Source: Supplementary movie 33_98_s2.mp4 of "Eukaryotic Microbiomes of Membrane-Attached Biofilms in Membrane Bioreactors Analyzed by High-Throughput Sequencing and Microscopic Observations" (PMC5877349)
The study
The authors ran a 27-L bench-top membrane bioreactor, started with municipal sludge, on piggery wastewater. They compared the eukaryotes in biofilms on the filtration membranes under three operating conditions (non-acclimatized, acclimatized, and overloaded) using 18S rRNA gene sequencing and microscopy.

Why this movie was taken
The file has no caption and the text does not cite it, so its exact purpose is unsure. It is probably live microscopy of eukaryotic microbes from a membrane-attached biofilm. The single greyscale panel looks like differential interference contrast (DIC), which the paper used with a 63x/1.40 oil objective on scraped biofilm. No fluorescent marker or colour code is seen. Which operating condition the sample came from, and the identity of the organisms, are not stated. No scale bar, clock or frame interval is given; the movie has 224 frames.

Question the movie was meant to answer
What do the eukaryotic microbes in the biofilm look like, and do their form, contents or position change over time?

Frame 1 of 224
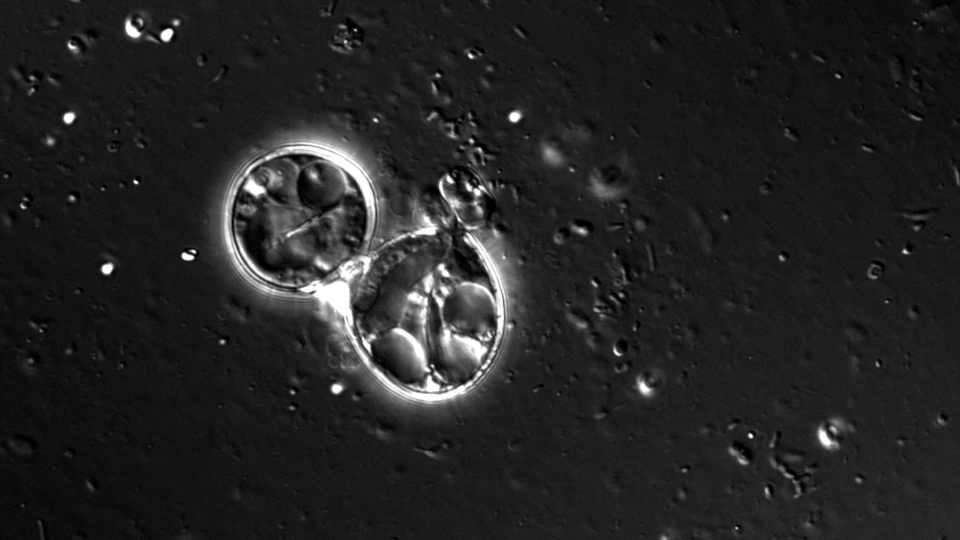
The system is a community of eukaryotic microbes living among bacteria in the biofilm that fouls a bioreactor membrane. In wastewater biofilms generally, ciliates and amoebae eat bacteria and digest them in food vacuoles, while contractile vacuoles expel the water that enters by osmosis. The movie is apparently meant to show whether such cells change in form, contents or position.

Here two large, rounded bodies meet at a refractile junction, either a physical attachment or simply contact between neighbours. A smooth, refractile boundary surrounds each, though the halo makes it impossible to say how much is true wall or pellicle. Both hold large, smooth, round inclusions, probably vacuoles, amid granular cytoplasm. The oval body also has a curved band along one side and a narrow central cleft. The band could be an elongated nucleus or a vacuole, and the cleft a feeding channel or just the seam between crowded vacuoles. A contracted peritrich ciliate is possible, but no cilia or stalk are clear, so a cyst, a testate amoeba or a fungal structure remains open.

The round body's outline looks intact, but the oval one's is interrupted at its upper margin, and the curved band points into that gap. A small vesiculated body and a fainter granular patch sit just outside it, so they may be cytoplasm extruded through a pore or tear, though separate small cells are possible. Rod-like and round particles, probably including bacteria, lie around as potential food. One frame cannot show whether either cell is active, resting or dying.

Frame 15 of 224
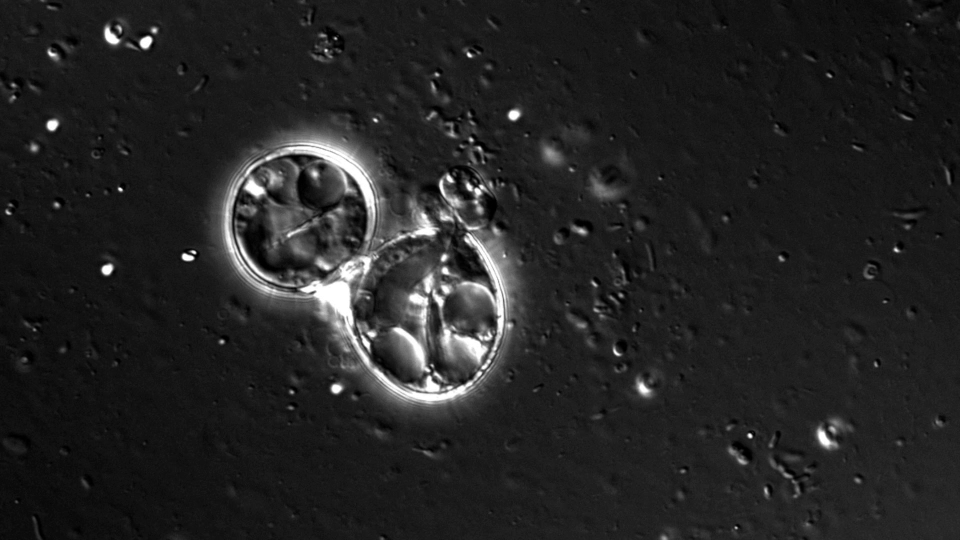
The oval cell's contents are already creeping toward the gap in its upper boundary. The curved band, which now looks broader and less sharply edged, runs up into the gap as a thin-edged neck. Just outside, a refractile cap has become clearer and edges outward. Inside, a refractile droplet has separated from its neighbour and climbed beside the band toward the gap, by about 6% of the round cell's width. Matter moving together on both sides of the gap suggests slow outflow through a pore or tear, and the band behaves more like a soft vacuole than a fixed elongated nucleus.

Both large cells otherwise hold their place and outline while the surrounding fluid slowly drifts. Many free particles, probably including bacteria, shift steadily the same way, most clearly beyond the round one. The drift neither converges on the cells nor swirls around them, so slow bulk flow under the coverslip explains it better than a ciliary feeding current. Several neighbouring grains stay put, as does the cluster beside the small vesiculated body, so these are probably stuck to the glass or to biofilm polymer.

The round cell's inclusions and straight internal streak keep their arrangement, and the oval cell's large vacuoles neither swell nor empty, so no feeding or contractile vacuole cycle is visible.

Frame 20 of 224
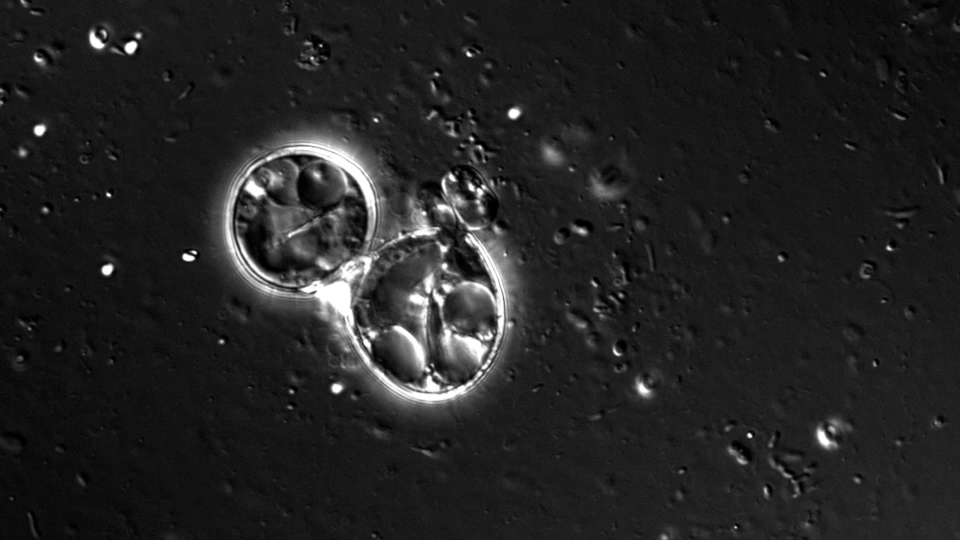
The oval cell is pushing material out through the gap in its boundary, and a first portion has probably pinched off outside. The refractile cap beyond the gap has moved outward and now crowns a distinct round vesicle beside the vesiculated body. The neck that joined it to the curved compartment inside is gone, and the compartment ends in a blunter tip just short of the gap. A vesicle constricted at the opening would leave exactly this pair of rounded ends, although part of the neck may have slipped out of the focal plane.

The refractile droplet inside climbs further and reaches the compartment's tip, following the same route. That makes inert debris lodged against the cell an unlikely reading of the outer vesicle. The vesiculated body itself shifts very slightly away, as if pushed.

The two large cells keep their outlines, vacuoles and streak. Free particles still drift one way while stuck grains stay put, consistent with bulk flow. Their motion comes in two jumps because images repeat, so it is not evidence of pulsed pumping by a cell.

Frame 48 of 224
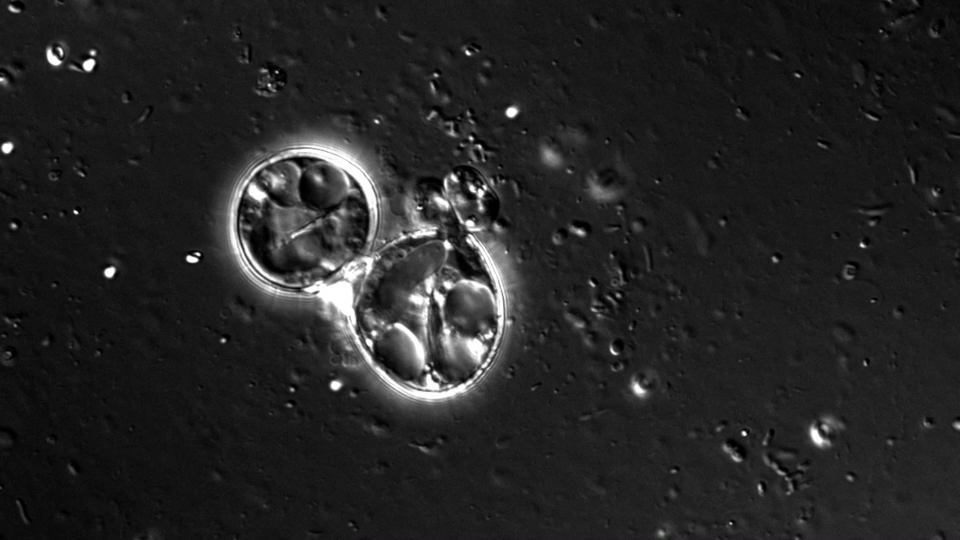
The oval cell is leaking visibly: a refractile droplet from inside has passed through the gap and lodged at the base of the vesiculated body outside. It can be followed step by step across the boundary, so the opening is real and the vesiculated body is extruded cytoplasm still connected to the cell, not a separate organism. A second droplet climbs the same route and now sits at the tip of the curved compartment. That compartment has rounded into a smooth, lens-shaped body just beneath the gap, probably a vacuole drawn toward the opening.

The first vesicle outside loses its outline within the granular lobe, perhaps by dispersing or turning out of view, while the lobe spreads a little toward the round cell. The other vacuoles keep their size, so this is slow outflow, not contractile emptying.

The round cell narrows by about 2% and is nudged toward its neighbour, while the refractile junction holds. Free particles on its outer side slide farther away, and paths above and below the pair bend toward each other, as passive flow does in closing behind an obstacle. A few bright grains nearby barely move, so they are probably stuck. Neither cell swims or feeds.

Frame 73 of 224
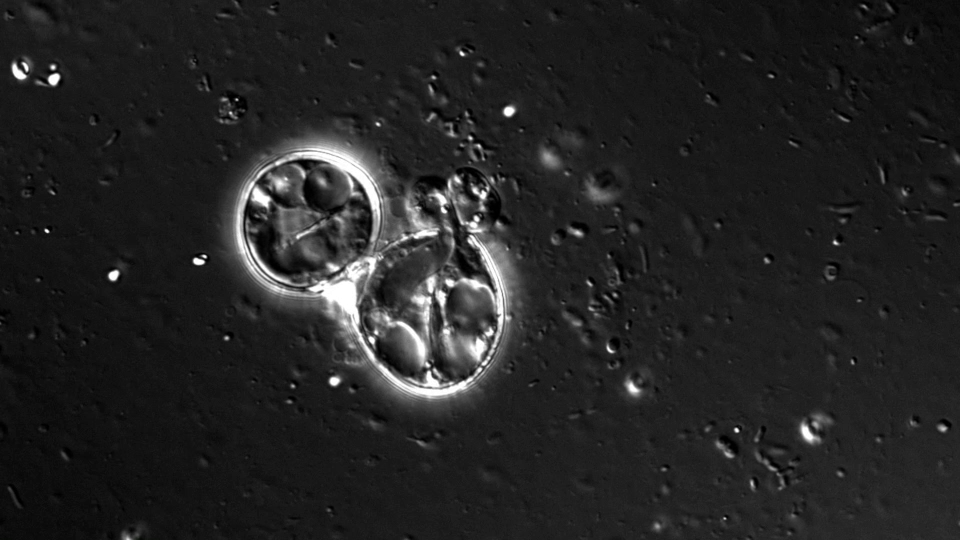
The oval cell is losing contents slowly through the opening in its upper boundary. The second refractile droplet has now crossed the gap and travelled up into the outer lobe, and another droplet has joined the one in the vesiculated body, so material is reaching both outer bodies. Behind it, the smooth, lens-shaped compartment has followed: it tapers upward into a narrow neck whose tip stands in the gap at the lobe's base. A vacuole being squeezed through a pore or tear would explain this. Because free droplets make the same crossing, a pre-existing neck merely coming into focus is unlikely, though early emergence from a cyst is not excluded.

The other vacuoles, and the round cell's inclusions and streak, keep their arrangement, and no contractile cycle appears. The round cell narrows by another 2-3% and edges toward its neighbour, and the bright grains beyond it creep the same way while free particles continue in the opposite direction. This suggests passive movement of a shared surface or polymer layer, not motility, and means those grains are not rigidly fixed, as I had proposed.

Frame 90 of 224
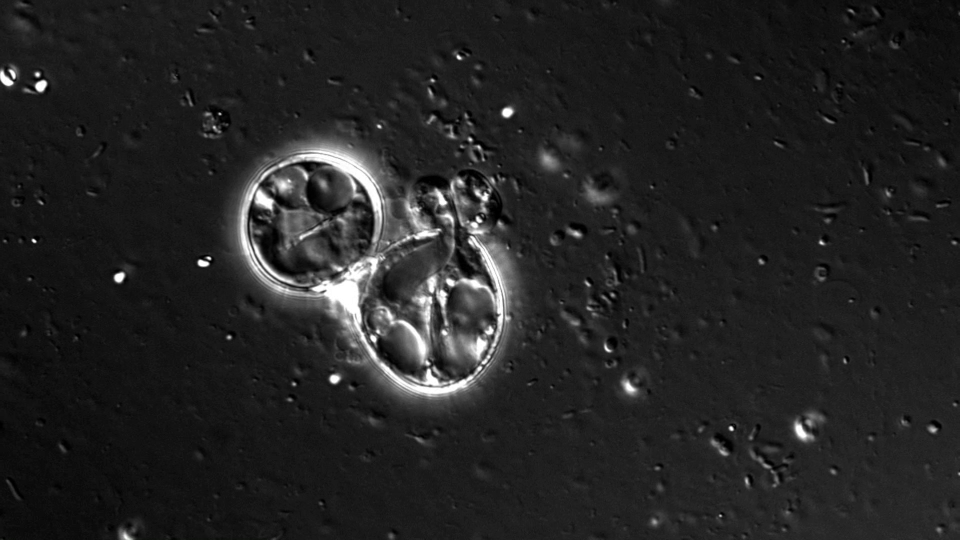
The oval cell's inner compartment now extends out through the opening as a smooth strand whose tip has entered the lobe. The tip has advanced by about a tenth of the round cell's width, pushing the refractile granules ahead of it into a cap, while the compartment's far end draws back from the lower vacuole. The leading end advancing as the rear retreats is what a soft, membrane-bound vacuole does when it is squeezed through a pore.

Neither outer body clearly enlarges yet. A small round vesicle beside the oval cell's lower vacuole is sharper, probably uncovered as the compartment withdraws. The large vacuoles keep their size, so most of the contents are still retained and no contractile cycle appears.

The oval cell draws in by about 1% at its lower margin and the round cell narrows by nearly 2%, although no opening is seen in the round one. The round cell keeps its internal arrangement and edges toward its neighbour along with the nearby bright grains, while free particles drift the opposite way. That again points to passive movement rather than swimming or feeding.

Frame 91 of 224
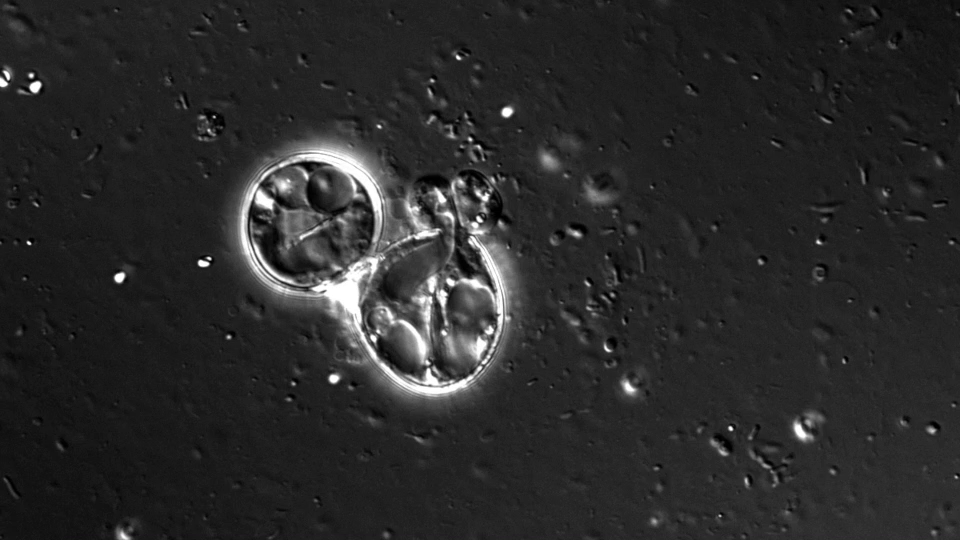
The cell pair barely changes over this single step: the strand's end moves outward by less than 1% of the round cell's width, in keeping with a slow, continuing squeeze. The lobe, vesiculated body and large vacuoles keep their form, as do the round cell's inclusions and streak. A sudden rupture or a contractile discharge during this interval is therefore unlikely.

What moves more is the fluid. Beyond the round cell, rods, small grains and a larger granular, rounded body all shift by nearly the same small distance, away from the pair. Objects of such different sizes moving together suggest bulk flow carrying them, since swimming or crawling would give each its own path. The granular body could be a small protist or a clump of debris, but it shows no motility of its own here. Two bright grains near the round cell stay put, so they are probably held by the surface or by biofilm polymer.

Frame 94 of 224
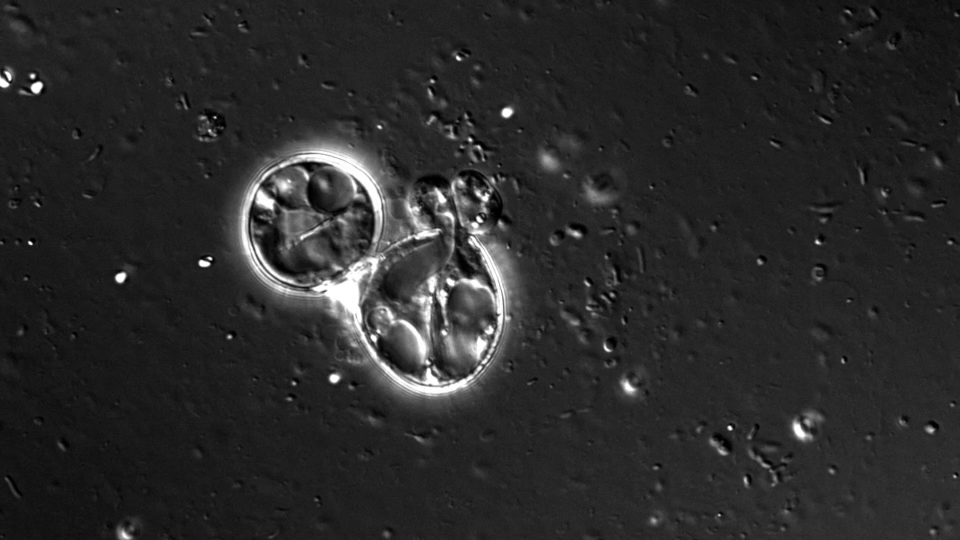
No new view of the cells arrives in this interval: the images from frames 91 to 94 are repeats of one view. The strand through the gap, the lobe, the vesiculated body, the vacuoles and the round cell's streak therefore look the same because nothing was refreshed, not because the outflow paused. The still fluid has the same explanation, and the tiny shifts of grains are only flicker between repeats. The interval says nothing about whether the pore is open, or whether the cells are feeding or contracting.

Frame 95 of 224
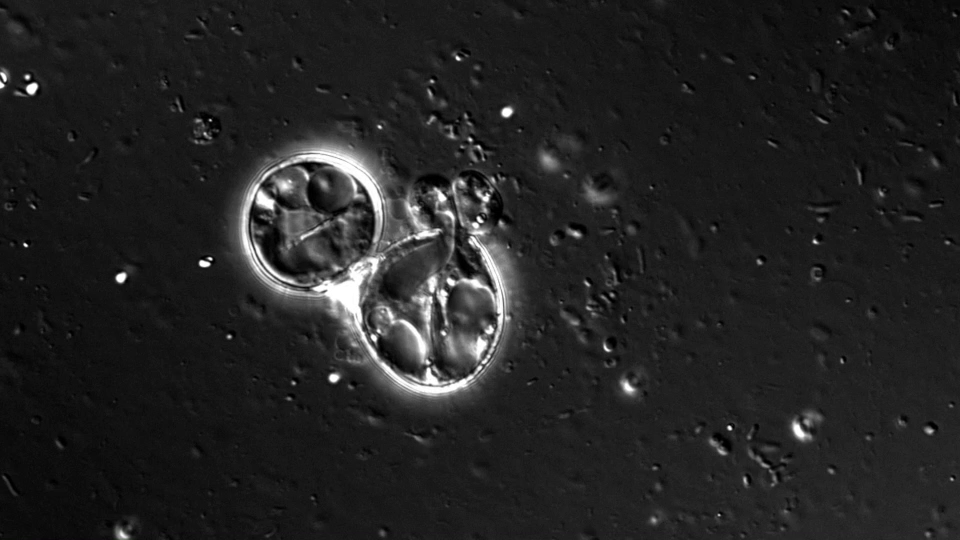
The fluid carries loose material past the cell pair while the oval cell's contents creep outward. On the outer side of the round cell, rods, small grains and the granular rounded body all move away by similar small distances in one frame. Bright grains nearby, probably held by biofilm polymer or the surface, do not move. Above the pair the paths tilt down and below it they run almost level or slightly up, as expected where slow flow closes behind an obstacle. The granular body keeps its internal pattern and moves with the rest, so it shows no motility of its own.

The strand's end within the lobe advances by less than 1% of the round cell's width, again consistent with a slow squeeze through the opening. The outer bodies and vacuoles, and the round cell's inclusions and streak, keep their arrangement, with no contraction.

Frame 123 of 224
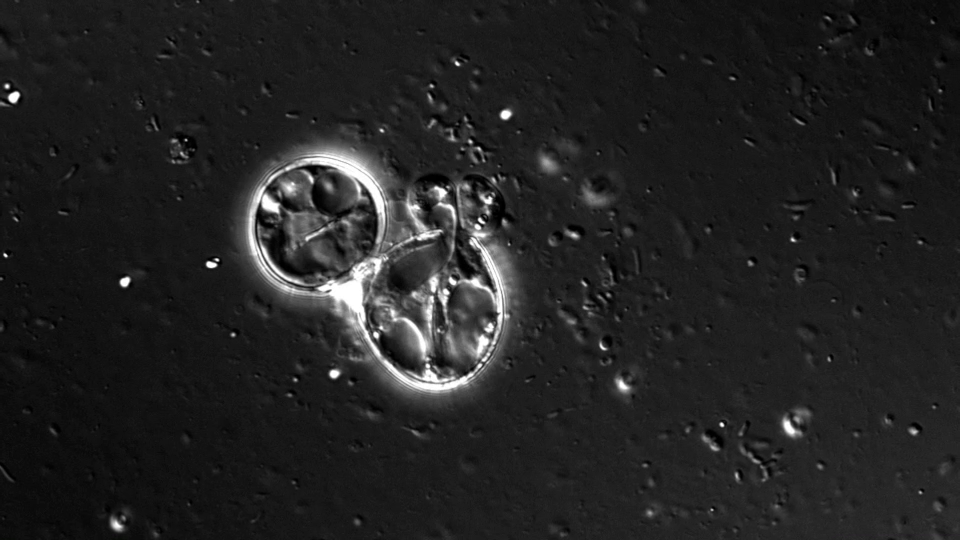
The oval cell is still transferring its inner compartment outward, and the strand's end is swelling into a small bulb inside the lobe. The bulb's tip climbs farther while the compartment inside shortens by roughly a tenth, its rear end drawing back toward the opening. The lobe widens by about a fifth, so it is being filled, and the vesiculated body beside it is pushed aside and looks more separate. Gain outside matched by loss inside fits a membrane-bound vacuole squeezing through a narrow pore better than a finished leak. Held grains nearby stay equally sharp, so refocusing explains little of it.

On the oval cell's outer side, the border between the two large inclusions fades until they can no longer be told apart. The vacuoles may have fused, or crowding may hide the border between them. No contractile cycle appears.

The round cell narrows by about 3%, mostly on its outer side, keeping its vacuoles and streak. Held grains on either side of the pair converge by a similar proportion, so cells and adhering polymer film are drawing in together. The granular body keeps drifting away with other loose particles, still fitting bulk flow rather than feeding.

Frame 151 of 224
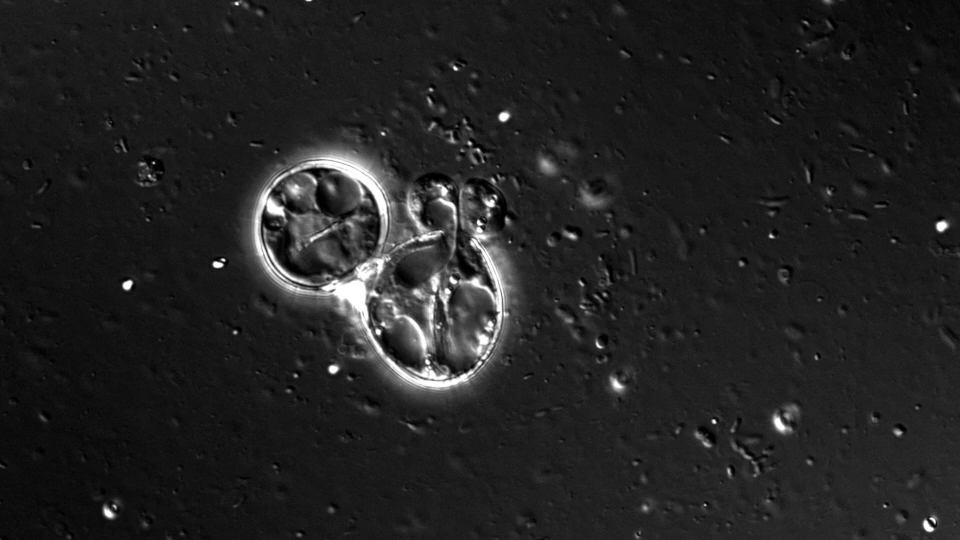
The oval cell goes on passing its compartment out through the opening. The bulb within the lobe broadens and rounds, its projected area growing by roughly two thirds, while the compartment inside loses about a fifth. The two together keep nearly the same total area, as expected if one closed, membrane-bound body is moving across the boundary without bursting. The vesiculated body is displaced outward as the lobe fills, and the cell's lower margin draws in a little. Extrusion under slight internal pressure, or a cell pulling inward around its contents, would both fit.

The drawing-in is not specific to this cell: the round cell also narrows by about 2%, and held grains across the pair converge by a similar amount. A uniform scale change does not explain it, because grains on the round cell's far side move apart and the cluster beside the vesiculated body stays put. Evaporation drawing down the film and concentrating its salts, so that cells lose water, is only a guess.

The large vacuoles and the round cell's streak persist without contractile cycling. The granular body drifts steadily farther away as other particles enter from upstream, so passive flow still outweighs any evidence of feeding.

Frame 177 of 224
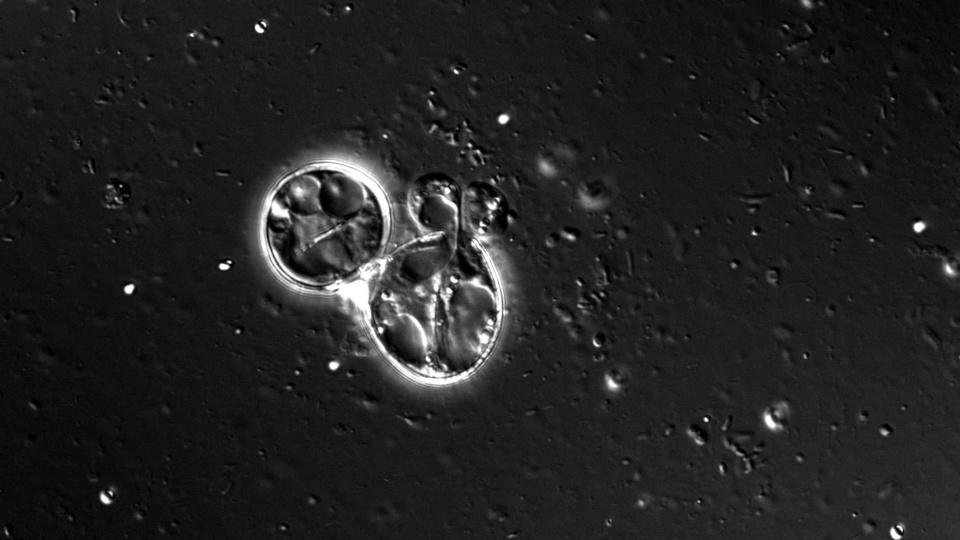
The oval cell is still moving a membrane-bound compartment out through the opening in its boundary, slowly and without any sudden discharge. The strand's end inside the lobe rounds further into a smooth bulb capped by granular material, while the compartment inside shrinks again and the vesiculated body is displaced outward. This opposite change suggests a vacuole squeezing through a pore into a pocket of cytoplasm. Pressure-driven herniation or early emergence from a cyst could both produce it; the lobe itself barely enlarges.

The round cell narrows by about 3%, mostly on its outer side, with its vacuoles and streak in place. Held grains on either side of the pair converge by about the same proportion, so the cells may be drawing their adhering film inward, or the film may be carrying them. Grains farther out on the round cell's side separate instead, so this is not a uniform scale change. Slow water loss, or a change in how far the coverslip flattens the cells, would fit, though each is still a guess. Neither cell shows a contractile cycle, and the granular body still drifts away with the fluid.

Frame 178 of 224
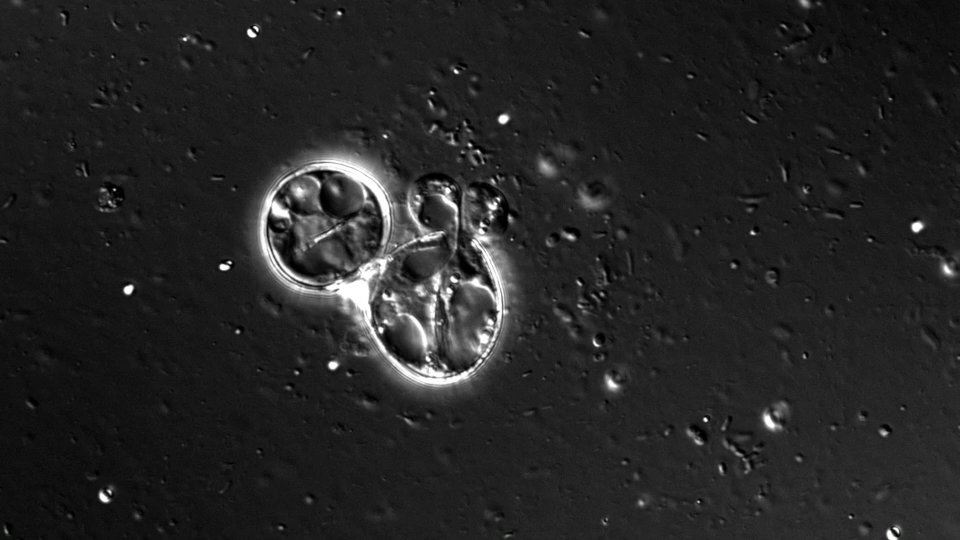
The cell pair shows no detectable change over this single step, so the suspected extrusion through the oval cell's opening is still too slow to register between frames. The bulb inside the lobe, the strand, the compartment beneath the margin and the vesiculated body all keep their form. The round cell also keeps its size, vacuoles and streak, so any shrinkage is gradual rather than a contraction.

Only the fluid and its loose load move. Beyond the round cell, the granular body, a rod and small grains shift away from the pair by similar amounts, all angled toward the cell's sheltered downstream side. The rod and grain nearest the cell take the steeper angle, as expected where flow closes behind an obstacle. Nearby bright grains hardly move, probably because they are held to the surface or polymer. The granular body keeps its internal pattern, so it is again carried passively, with no sign of feeding or swimming.

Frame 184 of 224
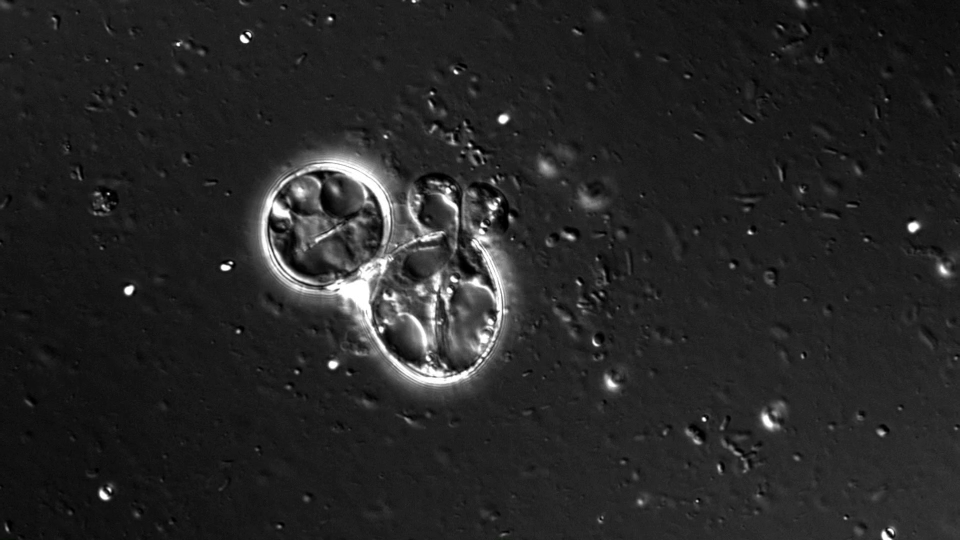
The cell pair stays quiescent while slow flow carries loose material past it. The bulb in the lobe, the strand crossing the oval cell's boundary, the compartment beneath it and the vesiculated body all keep their form. The suspected extrusion therefore gains no support here, and neither cell shrinks or cycles a contractile vacuole.

Beyond the round cell, the granular body, a rod and a bright particle upstream of them move away by nearly the same small distance and angle, with the granular body's internal pattern unchanged. The rod, probably a bacterium, also tilts slightly. Shear or Brownian tumbling explains this without swimming, since its path matches its neighbours'. Bright grains close to the round cell barely move, so they probably remain held by polymer or the surface.

All this displacement falls in one step among repeated images, so the interval is effectively one fresh view, and the stillness inside the cells rules out only a fast discharge.

